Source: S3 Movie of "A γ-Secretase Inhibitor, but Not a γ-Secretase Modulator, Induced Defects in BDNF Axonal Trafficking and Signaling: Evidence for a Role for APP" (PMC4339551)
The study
The authors treat cultured rat embryonic neurons with a gamma-secretase inhibitor (BMS-299897), a gamma-secretase modulator (sGSM41) or vehicle (DMSO), and examine axonal transport of the growth factor BDNF, its signalling, and other features of the neurons.

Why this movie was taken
It is the modulator condition of a set of three, alongside vehicle and inhibitor. Rat E18 hippocampal neurons were grown in a microfluidic chamber that separates distal axons from cell bodies, and treated with sGSM41 (2.5 µM for 24 h in most experiments). BDNF tagged with quantum dots (QD655, bright spots on black) was added only to the distal axon side for 2 h before imaging. The single-panel view shows the microgroove area, where axons run between the compartments; the axons themselves are not labelled. Movement to the right is retrograde, towards the cell body; movement to the left is anterograde. Live imaging with a 100x objective, 1 frame per second, clock 0 to 119 s. Scale bar 5 µm.

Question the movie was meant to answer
How do the BDNF spots behave along axons after sGSM41 treatment: do they move, in which direction, how fast and how steadily?

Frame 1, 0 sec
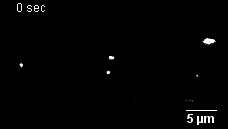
Hippocampal axons bring BDNF home from their tips, and this movie follows that cargo within them. At the distal axon, BDNF binds TrkB (and p75NTR) and is endocytosed. In neurons generally, dynein then carries the resulting signalling endosomes along microtubules toward the soma, while kinesins can pull the same organelles back, so runs, pauses and reversals reflect the balance of motors and the state of the track. Because BDNF-QD was given only to the distal compartment, spots within the grooves have most likely been internalised and transported there over the past 2 h, though a single frame cannot exclude label stuck outside an axon.

The test is whether sGSM41 leaves this traffic intact. A modulator shifts gamma-secretase toward shorter Aβ peptides without blocking cleavage, whereas an inhibitor lets uncleaved substrate fragments, such as APP C-terminal fragments, build up.

At 0 s the axons hold a few well-separated BDNF carriers: one on the distal side, two midway on apparently different paths, and a small and a much larger one nearer the soma. The large one, about 2 µm long, is probably several endosomes or a multi-dot carrier, perhaps smeared by motion. Cargo has therefore reached the grooves under sGSM41, but direction and speed are still unknown.

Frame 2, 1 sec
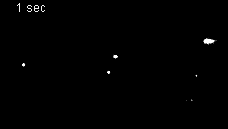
Two of the BDNF carriers are already advancing toward the soma, so retrograde transport is running in these sGSM41-treated axons. In one second the upper midway carrier moves about 0.7 µm and the distal one about 0.4 µm. Steps this large are unlikely for an endosome diffusing in crowded axoplasm, and the speeds fit dynein-driven travel known from other neurons, though one interval cannot establish a sustained run.

The lower midway carrier, only a couple of micrometres away, stays essentially in place. Moving and resting cargo side by side suggests local control, such as motor engagement or tethering on each carrier or axon, rather than a general stall. The small carrier nearer the soma shifts only about 0.1 µm distally, too little to call anterograde transport.

The large carrier also holds its position, so motion smear now looks an unlikely reason for its length; a cluster of endosomes or a multi-dot compartment fits better.

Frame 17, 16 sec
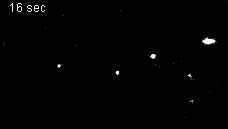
The BDNF carriers keep heading for the soma, but in an uneven stop-start way. The upper midway carrier gains about 6 µm net toward the soma in 15 s. It runs at roughly 0.6 µm/s until 8 s, drops back about 1.6 µm in the next second, hovers until 11 s, then resumes retrograde travel. Opposing motors, probably dynein and kinesin, on one endosome could do this.

The distal carrier covers nearly 5 µm by 8 s, then slows and almost stalls, as if its dynein teams disengaged or met an obstacle. The lower midway carrier rests until about 8 s, then creeps just over 1 µm toward the soma, so it was paused rather than trapped.

A further, dimmer carrier crosses between the midway and proximal cargo. It is glimpsed between blinks from 2 s and covers about 9 µm toward the soma by 13 s, averaging 0.8 µm/s, the most sustained dynein-like run so far. It then lingers until 16 s beside the small proximal carrier, which has itself moved about 1 µm distally, mostly between 4 and 8 s. The large cluster stays put. sGSM41-treated axons still support dynein-like speeds, but without vehicle for comparison its effect cannot be judged.

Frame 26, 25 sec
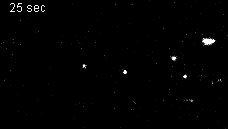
Each BDNF carrier keeps switching state on its own schedule, which points to control at the endosome or its axon rather than a shared stop signal. The distal carrier stays parked until about 20 s, then runs about 4 µm toward the soma by 24 s, near 1 µm/s, and pauses again. Its earlier stall was therefore reversible, probably ended by dynein re-engaging or an obstacle clearing.

The upper midway carrier gains almost 5 µm by 22 s, then backs up roughly 1.5 µm toward the axon tip by 25 s. The retreat comes as two separate steps of 0.7 to 1 µm around a one-second halt. Kinesin pulls, elastic recoil when dynein lets go, or back-and-forth diffusion could each produce it, so the motor is not settled. The lower midway carrier only creeps about 1 µm somaward.

The small proximal carrier resumes anterograde movement, mostly after 22 s, so its earlier stop was a pause. The large cluster remains anchored. Retrograde travel still dominates, though unsteadily.

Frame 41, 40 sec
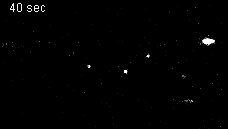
The upper midway BDNF carrier swings back toward the axon tip, weakening the earlier view that somaward pull simply prevails. It slips about 1 µm and recovers by 28 s, then covers about 4.6 µm anterogradely by 31 s, with one step near 2 µm/s. It springs back about 1.5 µm at 32 s, wavers there until 39 s, then heads distally again, ending roughly 4 µm behind where it stood at 25 s. Three successive steps the same way fit kinesin-driven transport, assuming this is one carrier throughout. It looks stretched at 32 and 35 s, so it may hold more than one dot or be moving during exposure.

The distal carrier advances just over 1 µm by 30 s and pauses. It is missing at 35 s but back at nearly the same place by 37 s. Quantum-dot blinking best explains this, which would mean few dots, perhaps one, and so little BDNF per endosome. The lower midway and small proximal carriers only jitter, and the large cluster stays anchored. Under sGSM41, progress is fitful.

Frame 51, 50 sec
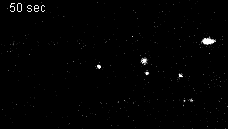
Retrograde drive has returned on two BDNF carriers, while their neighbours stay nearly parked, so the swing toward the axon tip was not general. The more distal of the two midway carriers covers just over 3 µm toward the soma. It starts slowly, pauses around 45 to 47 s, then speeds up to roughly 0.7 µm/s, as expected if dynein engagement improves or an obstacle clears. It passes within about 2 µm of the other midway carrier, which does not follow, fitting separate axons or tracks.

The distal carrier barely moves until 48 s, then gains about 1 µm by 50 s, another pause ending in renewed somaward travel.

The other midway carrier shifts about 1 µm obliquely, with little net transport; its axon may run at an angle or be bending. It dims at 42 and 47 s, probably from dot blinking, while its broader outline may be defocus. The small proximal carrier drifts slightly distally, and the large cluster stays anchored.

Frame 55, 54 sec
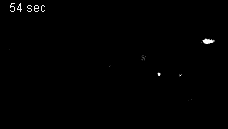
Dynein-like transport continues on the two BDNF carriers that had just restarted, so their renewed drive toward the soma has lasted several seconds. The lower midway carrier gains about 1.7 µm. It slows to about 0.2 µm/s until 52 s, then accelerates to about 0.7 µm/s by 54 s, perhaps as more dyneins engage or resistance falls. The distal carrier gains about 1.5 µm with a one-second pause at 52 s. It fades sharply at 53 s while its neighbours stay bright, again fitting blinking of a few dots. The general dimming at 54 s also affects the background, so it is not evidence that cargo was lost.

The other midway carrier shifts up to about 0.8 µm across the transport direction and back, with almost no progress along it. It alternates between compact and ring-like, supporting defocus; its axon is probably flexing, or it is loosely tethered. The small proximal carrier and the large cluster stay parked.

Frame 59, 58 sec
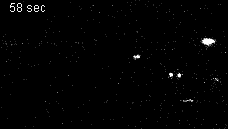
The three active BDNF carriers now follow different paths, one running toward the soma, one backing toward the axon tip and one stalled, so motor engagement is still decided locally. The lower midway carrier keeps a steady somaward run of about 0.6 µm/s until 57 s, as processive dynein would give, then stops about 1.3 µm short of the parked small proximal carrier. They lie nearly in line, so they may share an axon, and a local obstacle or tethering site could be holding both, though a one-second stop may be only a pause.

The upper midway carrier moves about 1 µm distally, mostly between 55 and 56 s, then slows. This could be a brief kinesin pull, and its earlier sideways shifts did not mean it was permanently tethered. The distal carrier loses its run and fades from view by 58 s even as the background brightens, probably by blinking or defocus.

A dim streak nearer the soma, in place since the start, shows again as the background brightens, and a faint patch flickers beyond the proximal carrier. Neither travels steadily, so they are probably dim, stationary label rather than new arrivals. The large cluster stays anchored.

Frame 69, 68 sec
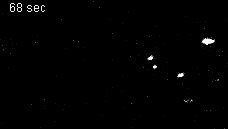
Travel toward the soma now wins on the upper midway BDNF carrier, but it advances in bursts. It drops about 0.9 µm distally at 59 s and returns within a second, then jumps about 0.9 µm somaward by 61 s, pauses, and gains another 1.2 µm between 64 and 66 s before stopping again. Its brief retreat has therefore reversed, as if dynein repeatedly engages and lets go.

The lower midway carrier stays stalled until about 61 s, then moves somaward until its spot merges with the small proximal carrier by 65 s. Its stop was thus a pause, and a shared axon is now more likely. Overlap does not show that the endosomes fused, and they barely advance together, so the local obstacle or tether may persist.

A compact spot near the upper carrier is bright by 68 s, with a fainter one trailing distally along the same line at 65 and 66 s. It is probably the distal carrier, back from blinking or defocus and running near 0.8 µm/s. To get here unseen it would have covered about 5 µm in 7 to 8 s, a similar pace, which supports that identity. The large cluster stays anchored.

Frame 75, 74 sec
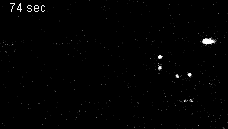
The merged pair of BDNF carriers comes apart, so the two endosomes met without fusing, and whatever held them there was not a lasting block. One moves about 0.9 µm toward the soma by 69 s, then slows and creeps roughly 0.5 µm further. The other, dimmer carrier stays behind. The leader is probably the mobile lower midway carrier, having passed the usually parked proximal one, though their identities could have swapped during overlap.

Farther from the soma, the upper of the two neighbouring carriers advances about 2 µm by 72 s, slips back about 1.3 µm within a second, then recovers nearly 0.8 µm. Such a fast recoil could be kinesin pulling, or elastic snap-back when dynein lets go under load. The lower one waits until 71 s, gains about 0.8 µm by 73 s, then backs up slightly. Their different timing argues against a shared axon movement, and the large cluster stays anchored. Net transport remains retrograde but fitful.

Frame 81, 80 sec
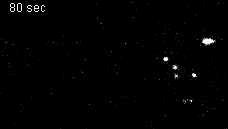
Dynein-like transport now carries mainly one BDNF carrier, the lower of the two neighbours farther from the soma, which leaves its partner behind. After a slight backward slip at 75 s it gains nearly 3 µm toward the soma by 80 s, averaging about 0.5 µm/s. It vanishes at 77 s and reappears farther along at 78 s, so transport probably continued through a blink of one or a few dots.

The upper neighbour moves only in short steps of about 0.5 µm, at 75 s and again at 80 s. It almost fades out at 77 and 78 s and returns close to where it was, as a paused, blinking cargo would.

The leader of the separated pair gains about 0.5 µm by 75 s, then stalls. Its dimmer companion stays parked, which supports its being the habitually stationary proximal carrier. The runner has just drawn almost level with that parked cargo, about 1.4 µm to its side. That offset suggests separate axons, but whether it can pass is still open. The large cluster stays anchored.

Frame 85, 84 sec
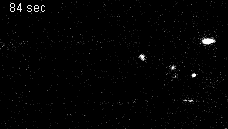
Transport toward the axon tip takes over on the upper of the two neighbouring BDNF carriers, erasing much of its recent somaward progress. It backs up about 4 µm, mostly in two bursts, about 2 µm between 81 and 82 s and just over 1 µm between 83 and 84 s, with a near-pause between. Repeated travel in the same direction is better explained by kinesin pulling than by one elastic recoil after dynein releases.

The lower neighbour gains only about 0.2 µm by 81 s, stalls, and slips back about 0.5 µm at 84 s. Its run has therefore ended level with the parked dim cargo. A local barrier shared by both is possible, but so is coincidence.

The parked cargo nearly fades at 82 to 83 s without moving. The leader and the large cluster stay stationary. Under sGSM41, direction is still set carrier by carrier, with retrograde travel briefly losing out.

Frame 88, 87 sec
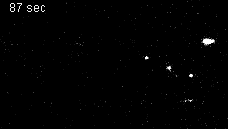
The upper BDNF carrier stops retreating and turns back toward the soma, so its kinesin-like excursion was temporary. It slips another 0.3 to 0.4 µm distally by 85 s, nearly stalls and dims at 86 s, then gains about 0.8 µm somaward by 87 s. The slow phase at the turn fits motors changing over, with dynein probably regaining the load, though one second of travel does not yet make a run.

The lower neighbour extends its slip toward the axon tip by about 0.6 µm, mostly by 86 s, then stops. The leader nearer the soma, stationary until 86 s, shifts about 0.4 µm distally by 87 s. These moves are too small to separate a weak kinesin pull from relaxation of a tethered endosome. The large cluster stays fixed and the upper carrier moves the opposite way in that last second, so field drift cannot explain them. The parked cargo fades almost completely without clear transport, probably by blinking or defocus.

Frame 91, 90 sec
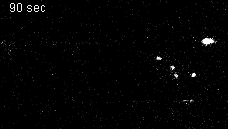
Dynein-like transport regains the upper BDNF carrier, turning its brief reversal at 87 s into a real somaward run. It gains about 0.8 µm by 88 s and another 1 µm by 89 s, then slows to about 0.4 µm in the last second. More than half of the ground lost during its kinesin-like excursion is now recovered.

The other mobile carriers also turn somaward, but out of step. The lower neighbour waits until 88 s, jumps about 0.7 µm by 89 s, then stops. The leader eases about 0.5 µm somaward by 89 s and halts, undoing its last distal slip, as either weak dynein pulling or a tethered endosome returning to rest would do. The large cluster stays fixed, so drift cannot explain these moves.

The parked cargo brightens at the same site by 89 s, even as the background darkens. That favours quantum-dot blinking over lost cargo, though local defocus remains possible.

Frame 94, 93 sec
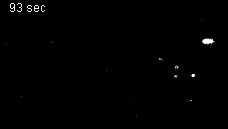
The somaward run of the upper BDNF carrier has ended, and transport has dropped to small steps on its lower neighbour. The upper carrier gains about 0.5 µm by 91 s but slips back most of that by 92 s, leaving only about 0.3 µm of net progress. That fits a stalled endosome jittering on its tether or held between weakly engaged motors. It fades strongly at 91 and 92 s while the leader stays bright, so blinking or slight defocus makes these short steps uncertain.

The lower neighbour wavers by 0.3 to 0.4 µm, then steps about 0.6 µm somaward by 93 s, probably by brief dynein pulling. This brings it back level with the parked cargo, about where its earlier run ended. Returning to that place keeps a local barrier possible, and whether it passes will be a test.

The parked cargo dims at 92 s without travelling, and the leader and large cluster stay put.

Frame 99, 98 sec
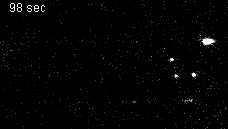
Dynein-like transport resumes on both mobile BDNF carriers, and the lower neighbour passes the suspected barrier. Level with the parked cargo at 93 s, it speeds up from about 0.3 to 0.7 µm/s and is some 1.5 µm past it by 96 s. This argues against a fixed block at that point on its path; its earlier halt there was more probably a motor pause or a temporary obstacle.

The runner is then missing at 97 and 98 s. Since it dimmed and recovered around 95 s, blinking or defocus is more likely than cargo loss, but its onward movement cannot be followed.

The upper carrier slips about 0.4 µm distally and waits until 95 s, then runs about 1 µm somaward in the next second, slowing over the following two to gain about 2 µm in all. Its stall was thus reversible, as if dynein regained the load.

The parked cargo fades at 95 to 96 s and returns in place, and the leader and large cluster stay put.

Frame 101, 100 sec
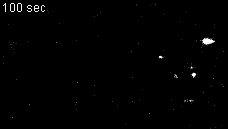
The upper BDNF carrier reverses again, its somaward run giving way to travel toward the axon tip. It moves about 1.2 µm distally by 99 s and another 0.6 µm by 100 s, losing most of its latest somaward gain. The fast first step could be a kinesin pull or elastic recoil as dynein lets go under load. The slower continuation leans toward kinesin, but two seconds cannot decide it.

A dim carrier appears at 99 s almost level with the leader, about 1 µm to its side. It is probably the lower neighbour, since it lies only about 1.2 µm somaward of where that runner was last seen. If so, it kept moving at about 0.4 µm/s on average while out of view, and it was not lost cargo. Its ring-like outline at 99 s favours defocus, perhaps combined with blinking. It makes no further progress by 100 s, though one second cannot tell a pause from the end of its run.

The parked cargo dims in place, and the leader and large cluster stay put.

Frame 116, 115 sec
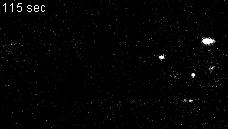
Persistence, more than speed, now sets how far BDNF gets. The lower runner, the dim carrier beside the leader, moves off toward the soma and gains about 3.4 µm by 112 s, with no visible reversal. It runs at about 0.5 µm/s from 100 to 104 s, creeps until 109 s, takes a second run of over 1 µm by 111 s, then stalls. Dynein runs broken by slow spells would give this stepwise, one-way progress.

The upper carrier moves faster but gains almost nothing. It advances about 1 µm net by 104 s, loses about 2.5 µm by 108 s, mostly in one second, recovers more than 3.5 µm by 112 s with a step of about 1.7 µm/s, then gives back about 2 µm by 115 s. Alternating dynein and kinesin pulls could produce such swings. Because they cancel out, diffusive back-and-forth motion along the axon, as described for some BDNF quantum dots in sensory axons [PMC9008462], is also possible.

The parked cargo is lost from 106 to 108 s but is back in place by 109 s, again fitting blinking. The leader and large cluster stay fixed, so drift cannot explain these moves.

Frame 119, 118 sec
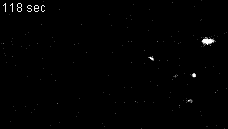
Opposing motors still seem to contest the upper BDNF carrier, and the distal pull wins in these last seconds. The endosome jumps about 1.4 µm toward the axon tip by 116 s, regains roughly 0.7 µm somaward by 117 s, then backs up about 1 µm by 118 s. Two distal bursts separated by a partial recovery fit kinesin pulls interrupted by brief dynein re-engagement, though recoil of a loaded endosome could add to each jump.

The lower runner stays stalled ahead of the leader until 117 s, then disappears at 118 s as the background also darkens, so blinking or lost contrast is likelier than departure. The parked cargo brightens and dims in place; the leader and large cluster hold still.

Near the movie's end, sGSM41-treated axons still move BDNF at dynein-like speeds, but with frequent pauses and reversals. Whether that unsteadiness is normal needs the vehicle movie.

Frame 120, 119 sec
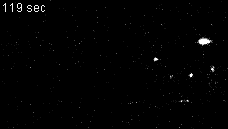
Pull toward the soma regains the upper BDNF carrier in the final second, so its latest distal excursion again proves temporary. It advances about 0.7 µm while the large cluster, the leader and the dim parked cargo all shift about 0.5 µm the other way. That shared shift is better explained by field movement than by anterograde transport, so the upper carrier's true gain is nearer 1.3 µm. This speed suits fast dynein, but recoil after kinesin lets go could also produce so quick a step.

A carrier reappears ahead of the leader, probably the lower runner, which supports blinking or lost contrast at 118 s over departure.

Overall, sGSM41-treated axons still carry BDNF mainly toward the soma, at roughly 0.2 to 1 µm/s. Pauses, reversals and parked cargo make that progress uneven. With so few carriers, only the vehicle and inhibitor movies can show whether the drug changes it.

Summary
BDNF taken up at axon tips, with its receptors, is carried home in endosomes hauled by dynein, while kinesins can pull them back. In these sGSM41-treated axons, three bright mobile carriers ended nearer the soma, each on its own schedule. The distal carrier covered about 12.5 µm by 50 s. If tracked correctly through blinking, it passed the parked cargo by 96 s and had covered about 31 µm by 119 s. The lower midway carrier rested first, ran between 40 and 57 s, merged with the small proximal carrier at 65 s and separated by 69 s, then stalled after 75 s. A dimmer, blinking carrier ran about 9 µm somaward between 2 and 13 s. The upper midway carrier ended about 7 µm ahead, with repeated distal excursions (28–31, 81–85 and 113–118 s among others). The small proximal carrier drifted about 3.5 µm distally, and the large cluster stayed anchored. Motor engagement therefore appears to be set locally, and persistence, more than speed, determined how far cargo got.

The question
After sGSM41, BDNF carriers still move, mainly retrogradely. Active runs reach roughly 0.5–1 µm/s, but pauses and reversals cut net rates to about 0.26 µm/s for the distal carrier, 0.17 for the lower midway carrier (to 80 s) and 0.06 for the upper one. Comparing 0, 50, 80 and 119 s shows the net travel; 80–90 s shows reversal and recovery; 93–96 s shows a steady run.

The movie answers the question partly. Direction is clear for the distal, lower midway and dim carriers, whose movement is directed. In the single vehicle movie, three carriers also run somaward, at about 0.3–0.8 µm/s net with pauses but no clear long reversals. In the single inhibitor movie, several stay parked or oscillate, one moves about 6 µm somaward and parks, and one travels about 14 µm distally. sGSM41 therefore looks nearer to vehicle in direction, but a handful of carriers per movie cannot establish a drug effect.

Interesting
First, the lower midway carrier probably passed the small proximal one without fusing and stalled within about half a micrometre of where that cargo began. This could mark a recurring stopping site, such as a varicosity or microtubule end. Its brighter, steadier signal after the meeting supports the identity, but the stopping site is a low-confidence guess. Two-colour BDNF dots with labelled microtubules or synaptic vesicles would test it.

Second, the upper carrier made micrometre-scale moves both ways, yet its steps barely predict the next and its net gain is no larger than an unbiased random walk with those steps would give. Opposing motors with very short runs could do this, but so could diffusive back-and-forth motion, perhaps of receptor-bound BDNF still on the surface. In sensory axons, BDNF quantum dots show such motion mainly near where they were added, while cargo under active transport rarely reverses [PMC9008462]. An extracellular quencher, acute dynein or kinesin-1 inhibition and faster imaging would separate these.

Third, the large cluster never visibly travelled, apart from slight shifts it shared with other stationary cargo. It could be a multivesicular or lysosomal store, or label stuck outside an axon. Confidence is low; LysoTracker, Rab7 labelling and an extracellular quencher would separate these.

